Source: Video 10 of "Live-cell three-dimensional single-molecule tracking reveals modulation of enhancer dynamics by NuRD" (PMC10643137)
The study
The authors track single NuRD molecules and labelled enhancer sites in living mouse embryonic stem cells, with and without MBD3, the subunit that links the two halves of NuRD, to ask whether NuRD affects how enhancers move.

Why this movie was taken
It is an example of the enhancer tracking. The cells express dCas9-GFP (shown in grey), directed near the Tbx3 enhancer by 36 guide RNAs. A bright spot is expected where many dCas9-GFP copies gather at the target; freely diffusing dCas9-GFP gives background. In this line MBD3 enters the nucleus only after tamoxifen; the file does not say whether it was added. Single 2D plane, oblique-angle illumination, one panel. Enhancer imaging used 500 ms exposures; the printed clock runs from 0.0 to 499.0 s. Scale bar 5 µm. A red dot on some frames is not explained; it probably marks the tracked spot's computed position.

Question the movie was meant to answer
How, if at all, does the labelled enhancer site move over time in a living cell?

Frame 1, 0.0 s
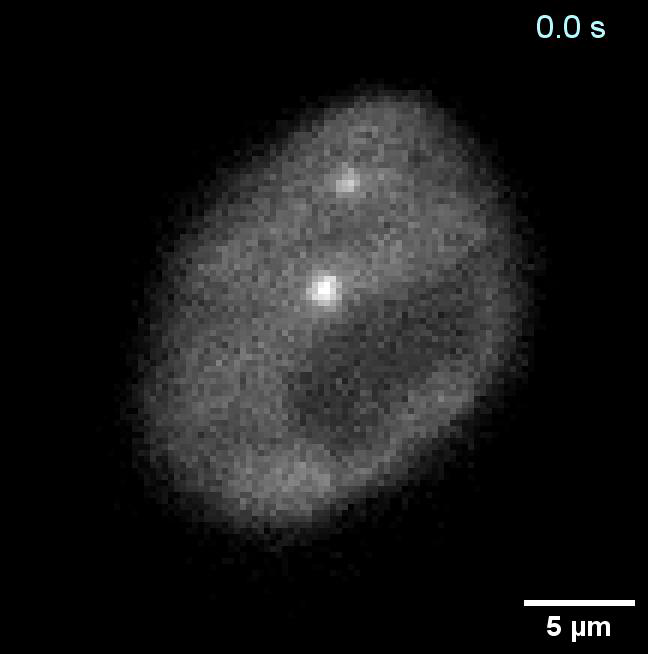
The system is the interphase nucleus of a living mouse embryonic stem cell, in which chromatin is a crowded polymer that never sits still. Thermal forces jostle each locus, its neighbours on the fibre tether it, and ATP-using machines such as remodellers, polymerases and loop extruders can change how far it wanders. dCas9-GFP binds DNA without cutting it, and 36 guides gather enough copies near the Tbx3 enhancer to stand out from the unbound pool. NuRD might alter this motion by changing chromatin compaction or contacts; whether MBD3 is nuclear here is unknown, so this cell alone cannot test that.

At the start, dCas9-GFP fills the nucleoplasm, and two sites concentrate it: a strong one beside a large, GFP-poor compartment, its centre roughly 1.5-2 µm from the soft border, and a weaker one about 5 µm farther off. That compartment is possibly a nucleolus, though nothing marks it, and dCas9-GFP without guide RNA is reported to collect in nucleoli rather than avoid them (PMC13127363). The two sites are plausibly the two Tbx3 alleles, the weaker lying out of the focal plane or carrying fewer dCas9 copies; an off-target cluster is also possible. Each spot's width is set mainly by optics and motion during exposure, so its centre reports the locus. One frame cannot yet show movement, and whole-nucleus drift or rotation must later be separated from chromatin motion.

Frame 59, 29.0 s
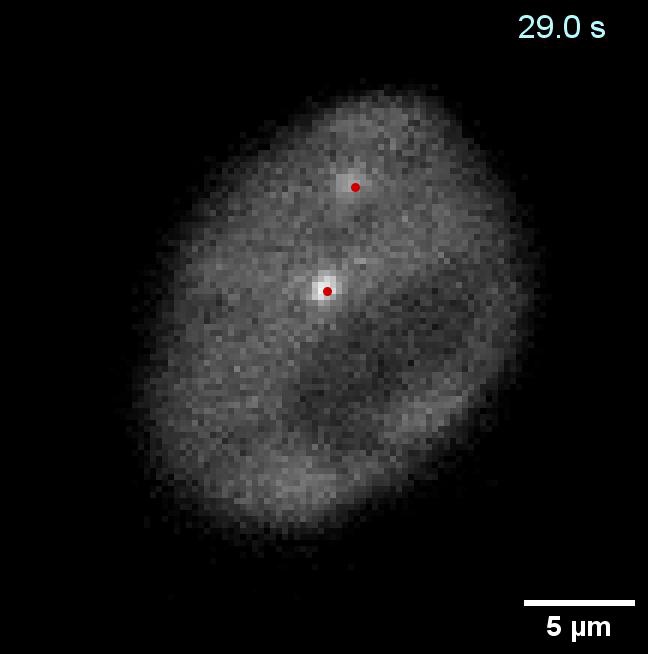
The stronger locus stays caged in its local chromatin over these 29 s, as expected of a fibre tethered by its neighbours, while the weaker one creeps 0.1-0.2 µm sideways. The stronger site shifts by no more than about 0.1 µm beside the GFP-poor compartment, and the spacing between the sites stays near 4.9 µm. The nucleus as a whole moves by less than about 0.05 µm, so it neither hides a large excursion nor explains the weaker site's step; local chromatin motion or a slight change in that part of the nucleus could. In other live-cell work, chromatin loci often wander a few hundred nanometres or less on this timescale, pulled back by polymer elasticity and crowding.

The persistent strong spot means the array keeps its dCas9-GFP, through stable binding or replacement. The weaker site is softer in the 29 s exposure alone and compact a second or two either side, so this flicker says nothing lasting about binding. Both sites now carry a dot, so both are apparently tracked; that fits two alleles but does not prove it. The dots sit a constant 0.2 µm or so off the fluorescence, so that offset is not movement.

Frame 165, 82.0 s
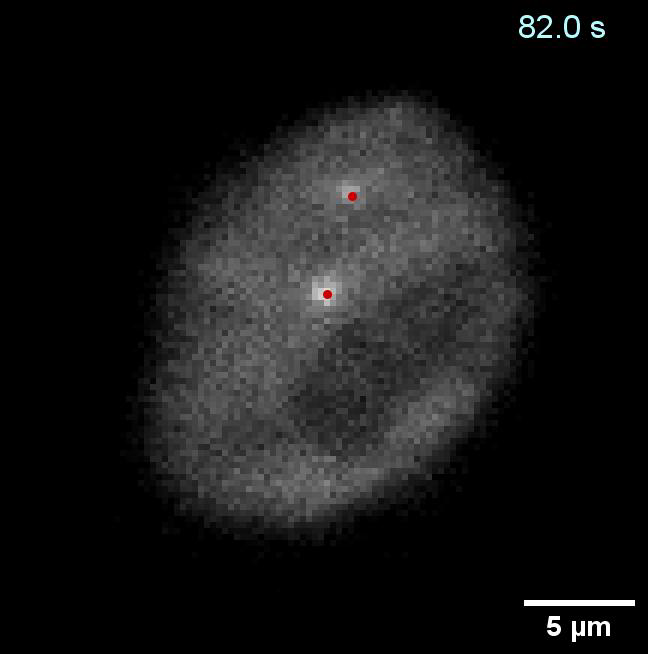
The weaker site now moves more than its partner, so the two loci seem to sample different local surroundings within one nucleus. Over these 53 s it creeps about 0.4 µm toward the stronger site, in small steps with a brief reversal near 58-64 s, and also wanders sideways and back. The stronger site shifts only about 0.1 µm and stays beside the GFP-poor compartment. Their spacing shrinks from about 4.9 to 4.6 µm, which a rigid shift of the whole nucleus within the plane would not produce. The nuclear end beyond the weaker site narrows and its texture shifts about 0.2 µm the same way, so local nuclear deformation or a slight tilt may have carried that chromatin for roughly half of its path. Slow relaxation of the polymer is another possibility, and one such path does not demonstrate directed transport.

The weaker site keeps its concentrated dCas9-GFP while it moves. The stronger site dims slightly near 82 s; defocus, bleaching or dCas9 loss could explain that.

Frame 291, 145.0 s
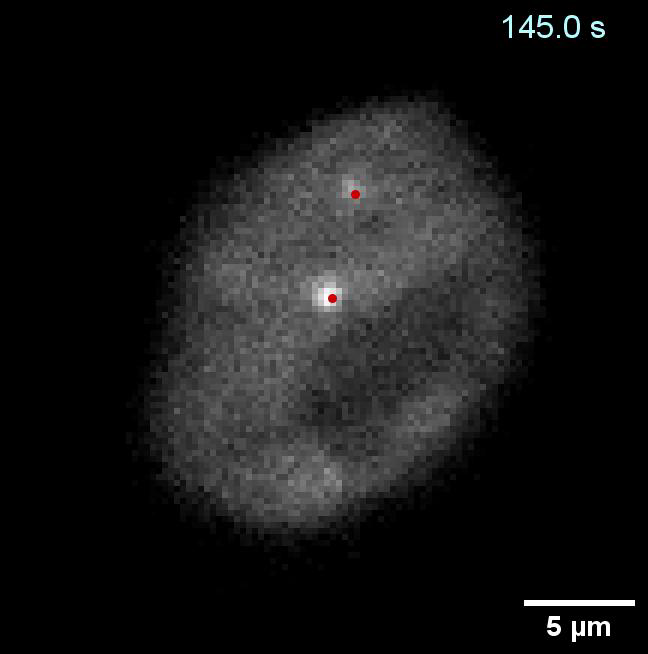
The loci's approach reverses: their spacing bottoms out near 4.5-4.6 µm around 90 s, then widens to about 4.9 µm, its starting value, so the chromatin was making an excursion rather than being drawn together. The sites need not be joined, so this suggests that each returns toward its own neighbourhood, not that a tether sets their separation. That fits slow viscoelastic relaxation of a tethered fibre, or nuclear deformation that then eases, better than sustained directed transport. The stronger site, quieter until now, contributes most of the change. It hardly moves until about 114 s, then creeps roughly 0.2 µm, away from its partner and toward the GFP-poor compartment. The nucleus as a whole shifts only a few hundredths of a micrometre along that direction, so this step is mostly local. The earlier contrast between a mobile weak site and a still strong one was therefore a short-window difference, not a fixed property of either locus.

Both sites, and the nucleus with them, also share a sideways drift of 0.1-0.2 µm, so some of each path is nuclear motion; the spacing change is not.

The stronger site is bright again, so its dimming was not lasting bleaching or dCas9-GFP loss; defocus is likelier. The weaker site is fainter from about 100 s to the end of the interval, plausibly because chromatin moves off the focal plane.

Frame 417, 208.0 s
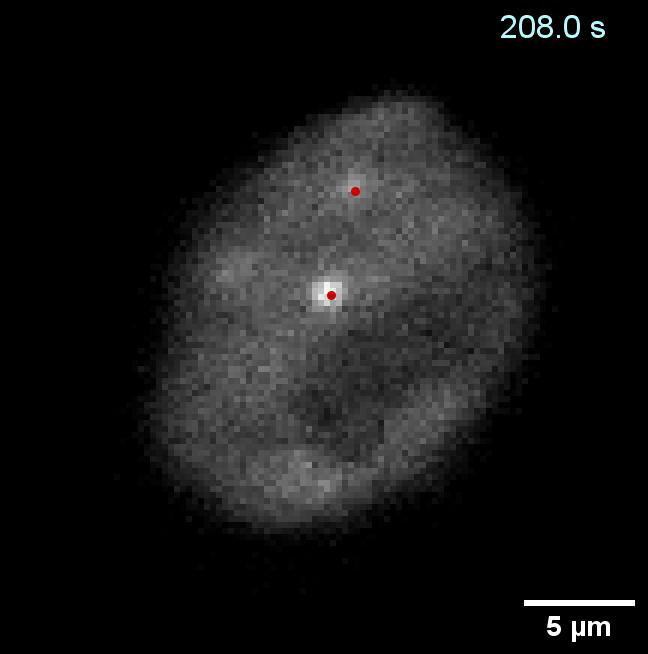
The two loci hold nearly the same arrangement, which fits tethered, confined chromatin better than one-way transport. Their spacing averages about 4.9 µm, edges up to roughly 4.95-5.0 µm by 166-176 s, dips to about 4.8 µm near 198 s and is back at about 4.9 µm by 208 s. The weaker site contributes most of the small stretch, shifting about 0.1 µm, while the stronger barely moves. These changes are close to the tracking precision; a viscoelastic fibre or a briefly deforming nucleus could produce them.

From 176 to 208 s the whole nucleus slides about 0.1 µm and the stronger site goes with it almost exactly, so most of its net movement is nuclear drift. The weaker site follows along the line joining them but lags sideways by about 0.1 µm, turning that line by nearly 2°. The GFP-poor compartment also changes apparent shape, perhaps through slight tilt or focus change, yet the stronger locus stays beside it.

At 176 s both sites are compact and visible without dots, so the missing markers do not mean lost dCas9-GFP.

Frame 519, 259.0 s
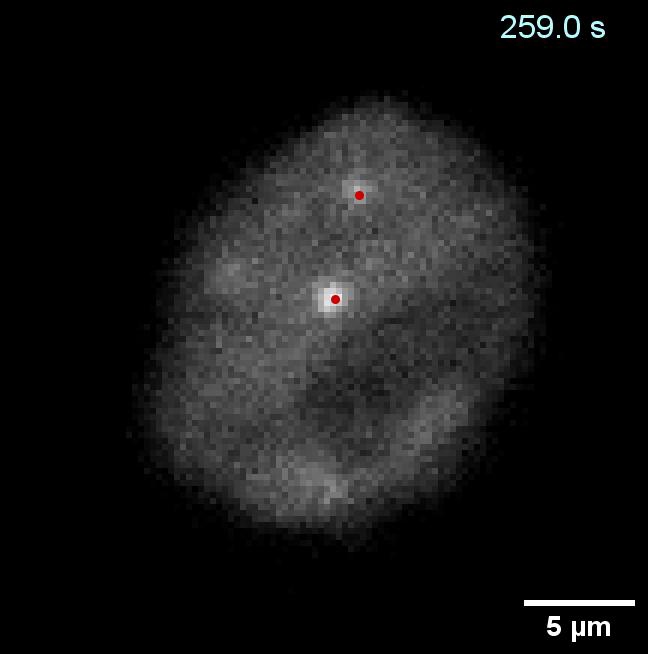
The two loci move together in this interval, so whole-nucleus or regional motion probably dominates their net path, with local chromatin motion adding a small fluctuation. Each ends about 0.2-0.3 µm from where it was at 208 s, in nearly the same direction, with their spacing (4.85-4.93 µm) and relative orientation almost unchanged. They keep pace at 234-242 s as well, so neither clearly leads the other. The nucleus itself shifts about 0.15 µm the same way, and the nuclear end around the weaker site about 0.2 µm, which accounts for half or more of both paths.

The nucleus is not simply sliding. Its blunt end beyond the weaker site narrows and draws back about 0.3 µm, a diffuse dCas9-GFP-rich patch grows clearer on one flank, and the GFP-poor compartment's far border blurs, suggesting slight reshaping or tilt through the focal plane. Cytoskeletal forces on the envelope are a possible cause, but are not visible here.

Both sites keep concentrated dCas9-GFP; the extra bright pixels at 242 s are gone a second later, so they are probably camera events, not new binding sites.

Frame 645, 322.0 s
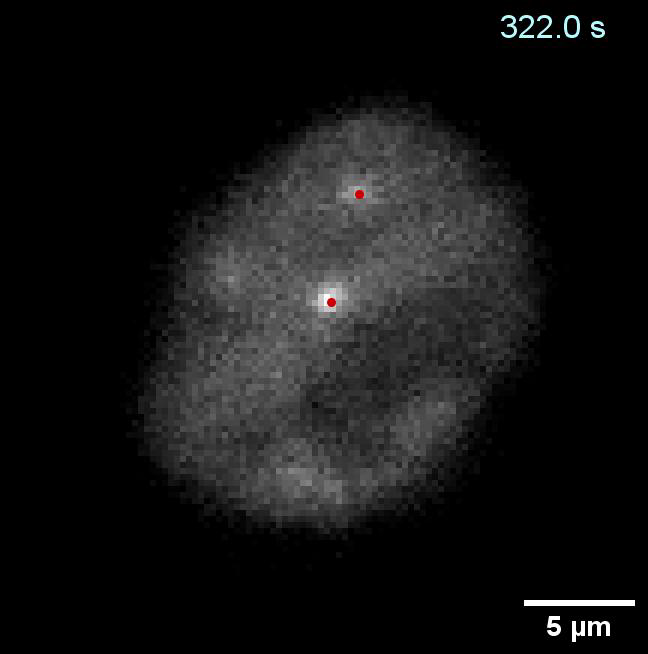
The two loci keep fluctuating in separation without either escaping its neighbourhood, as expected of confined chromatin. Their spacing widens from about 4.9 to 5.0 µm by 280 s, returns to about 4.9 µm by 301 s, and is near 5.0 µm again at 322 s. Both sites contribute each time. From 259 to 322 s each ends about 0.1-0.15 µm from where it was, but in opposite sideways directions. The line joining them first turns slightly one way and, after 280 s, turns back by about 3°. The long axis of the nuclear outline turns by a similar amount in the same sense, so slight nuclear rotation, real or from tilt, explains much of that late relative motion. The spacing changes are close to tracking precision, but drift or rotation within the plane cannot produce them. Thermal motion pulled back by the fibre could, as could slight stretching or tilting of the nucleus, whose end beyond the weaker site has drawn back a further 0.3 µm and looks rounder.

The stronger locus stays beside the GFP-poor compartment, and both sites retain concentrated dCas9-GFP.

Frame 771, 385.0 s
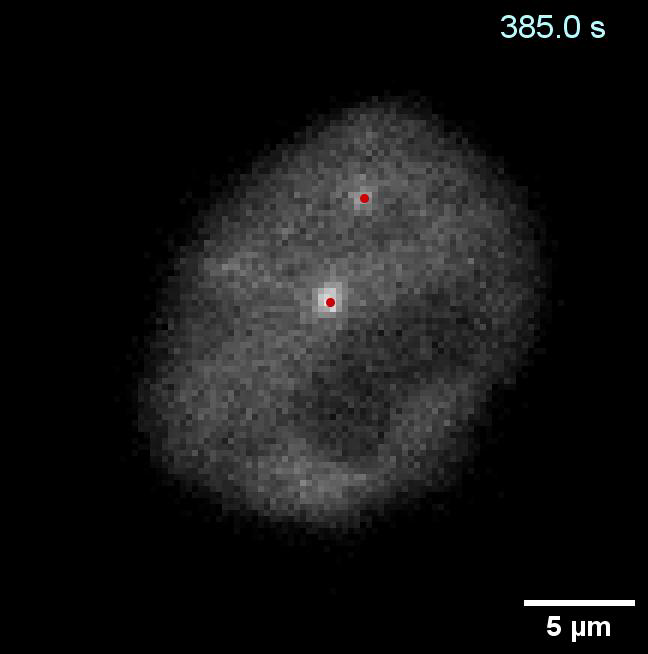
The loci reach their widest spacing of the movie so far and then relax, still without leaving their neighbourhoods. Spacing rises from about 5.0 to 5.1 µm by 343 s, as the weaker site edges about 0.1 µm outward, then falls to about 5.0 µm by 374 s and 4.9 µm by 385 s. The weaker site does most of the moving: from about 343 to 374 s it shifts 0.1-0.15 µm sideways, then about 0.1 µm toward its partner, while the stronger stays within about 0.1 µm. The line joining them turns by nearly 2° in the sense already seen, and the long axis of the nucleus turns slightly with it. Nuclear rotation or tilt could therefore carry part of the sideways motion, and spacing alone understates how much the loci move relative to each other.

The compartment's outline also changes. Local envelope deformation could have carried nearby chromatin along, as suspected at 82 s; thermal motion within its tether remains possible.

The weaker site is faint and broad around 364 s and sharper by 374 s, so brief defocus is likelier than dCas9-GFP loss, and probably interrupted tracking.

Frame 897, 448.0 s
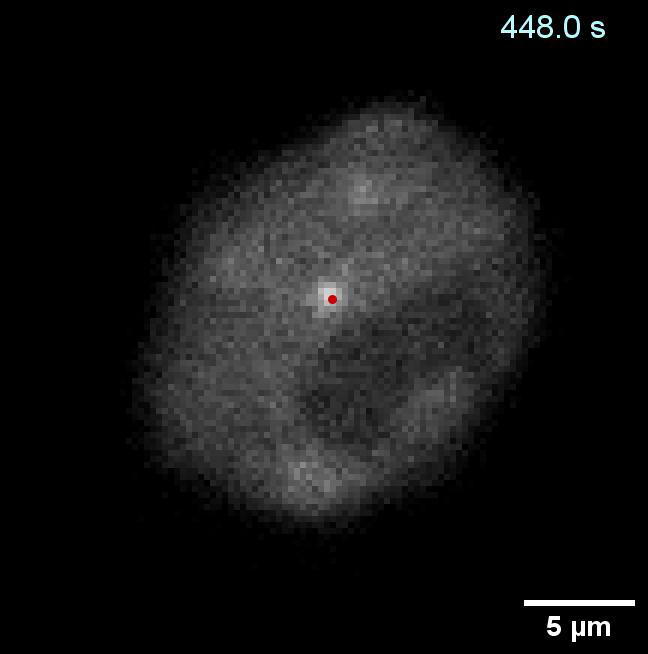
The two loci drift together while the weaker one probably slides out of the focal plane, a reminder that chromatin moves in three dimensions and this movie follows only two. From 385 to 427 s the stronger site moves about 0.25 µm and the weaker about 0.15-0.2 µm in the same direction. The GFP-poor compartment shifts about 0.2 µm with them, and the whole nucleus rather less, so this is mainly shared nuclear or regional motion rather than independent wandering. Their spacing dips from about 4.9 to 4.8 µm by 395-406 s and then stays within about 0.1 µm of that. The nucleus also keeps turning slightly, by 2-3°, and the line joining the loci turns with it.

The weaker site is visibly broader from about 410 s and by 438-448 s is a wide, low patch without a marker, too diffuse to place precisely. Its peak falls by about a third while its summed signal falls much less; dCas9-GFP loss would lower brightness without spreading it, so defocus is likelier, though a replicated locus whose sister copies separate could also broaden. The stronger site dims a little and broadens far less, so nuclear tilt or local axial motion fits better than a uniform focus shift. Confinement is therefore shown only within the imaged plane.

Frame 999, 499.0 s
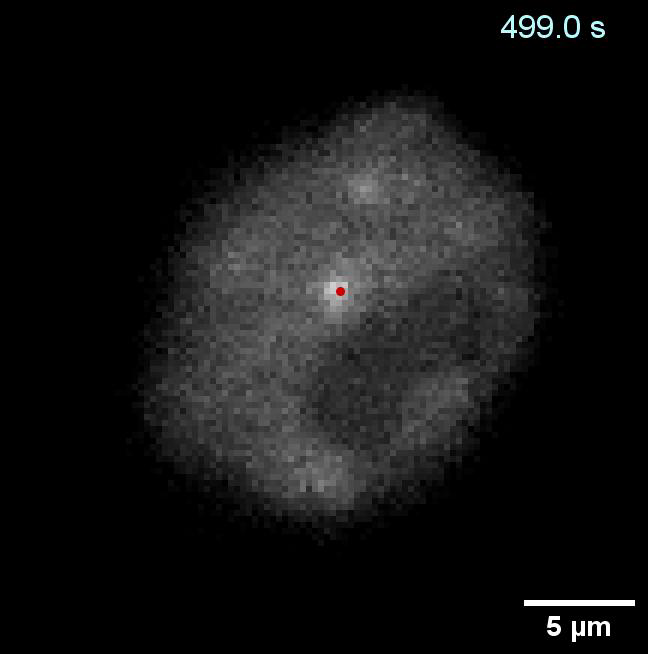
The nucleus carries both loci along in this last interval, and the stronger one makes one of its larger moves of the movie while staying beside the GFP-poor compartment. It creeps roughly 0.3-0.4 µm in small steps, partly toward its partner and partly sideways. The compartment and the far nuclear end each shift 0.2-0.3 µm in much the same direction, so whole-nucleus drift probably accounts for more than half of the path, with local chromatin motion or slight deformation adding the rest. Spacing reads about 4.8 µm, within its earlier range, but only loosely.

The weaker site does not recover. It stays broad and its peak falls to less than half of its level near 385 s; single exposures, such as those at 465 and 499 s, show a brighter centre, but it never regains its earlier compact form, and its marker appears only now and then. A second faint patch glimmers about 1.5 µm from it near 480 s; what that is cannot be told. The stronger site now also dims by nearly a fifth and broadens slightly, so a general focus change may add to the tilt. The weaker site's signal spreads more than it disappears, which still favours axial motion over loss of dCas9-GFP, though some loss or bleaching is not excluded.

Across 499 s, both loci fluctuate by tenths of a micrometre around a separation near 4.8-5 µm, consistent with confined chromatin carried by a moving nucleus. One cell of unknown MBD3 state cannot show whether NuRD changes that motion.

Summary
In the interphase mouse embryonic stem cell nucleus, thermal forces and ATP-using machines jostle chromatin, while neighbouring fibre tethers each locus. Guide RNAs gather dCas9-GFP into two foci, plausibly the two Tbx3 alleles, that stand out from the nucleoplasmic pool. The weaker site creeps toward its partner, shrinking their spacing from about 4.9 to 4.6 µm by 82-105 s. Spacing recovers to about 4.9 µm by 145 s, then fluctuates, reaching roughly 5.1 µm near 343 s. Between 208 and 259 s the two sites shift together with the nucleus. After about 280 s the nuclear outline and the line joining the sites turn slightly the same way. From about 410 s the weaker site broadens and fades, probably mostly from defocus, and it does not regain its compact form by 499 s. The stronger site moves 0.3-0.4 µm late, along with the nucleus, but stays beside the GFP-poor compartment. End to end, the stronger site shifts 0.5-0.6 µm and the weaker about 0.7 µm, less precisely, while the nucleus moves 0.4-0.5 µm in broadly the same direction, so most of the net path is probably nuclear drift and rotation.

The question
The movie answers partly. The labelled sites move in small, often reversible steps, superimposed on slower shared motion. Spacing falls by about 0.3 µm and recovers between 29 and 145 s, which drift or rotation of a rigid nucleus within the plane cannot produce; later changes in relative orientation partly follow rotation or tilt of the nucleus. Neither site escapes its neighbourhood within the plane. Over lags of 1-60 s in the first 400 s, the squared relative displacement grows roughly as time to the power 0.6, and values below 1 are usually read as confinement or a viscoelastic setting (PMC13039108). One track of this length is too short to exclude ordinary diffusion, and nuclear deformation is not removed, so subdiffusion and directed motion cannot be told apart here. Defocus after about 410 s hides axial motion, and the 500 ms exposure blurs faster motion. One cell of unknown MBD3 state says nothing about NuRD's effect.

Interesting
First, the weaker focus stays dimmer than its partner whenever both are compact. It may lie at another depth, carry fewer dCas9 copies, or differ in replication state. The difference is clear; its cause is uncertain. Its late broadening could be defocus or separating sister copies. 3D imaging with Tbx3 DNA FISH and a replication marker would test this.

Second, the stronger locus stays about 2 µm from the border of the GFP-poor compartment throughout, and late in the movie the two shift together. It could be linked to a nucleolus or its surrounding chromatin, or simply lie there by chance in a drifting nucleus. Proximity in this plane is clear; anchoring is a guess, and the gap argues against direct contact. A fibrillarin or nucleophosmin marker, followed across many cells, would test it.

Third, the nuclear end near the weaker site narrows and draws back during the first 280 s, and relative motion accompanies this at 82 s; later the nuclear axis and the line between the loci turn together. Envelope forces might move chromatin locally, although tilt could mimic this. Confidence is low. 3D tracking with a labelled lamina, before and after actin or microtubule disruption, would distinguish them.

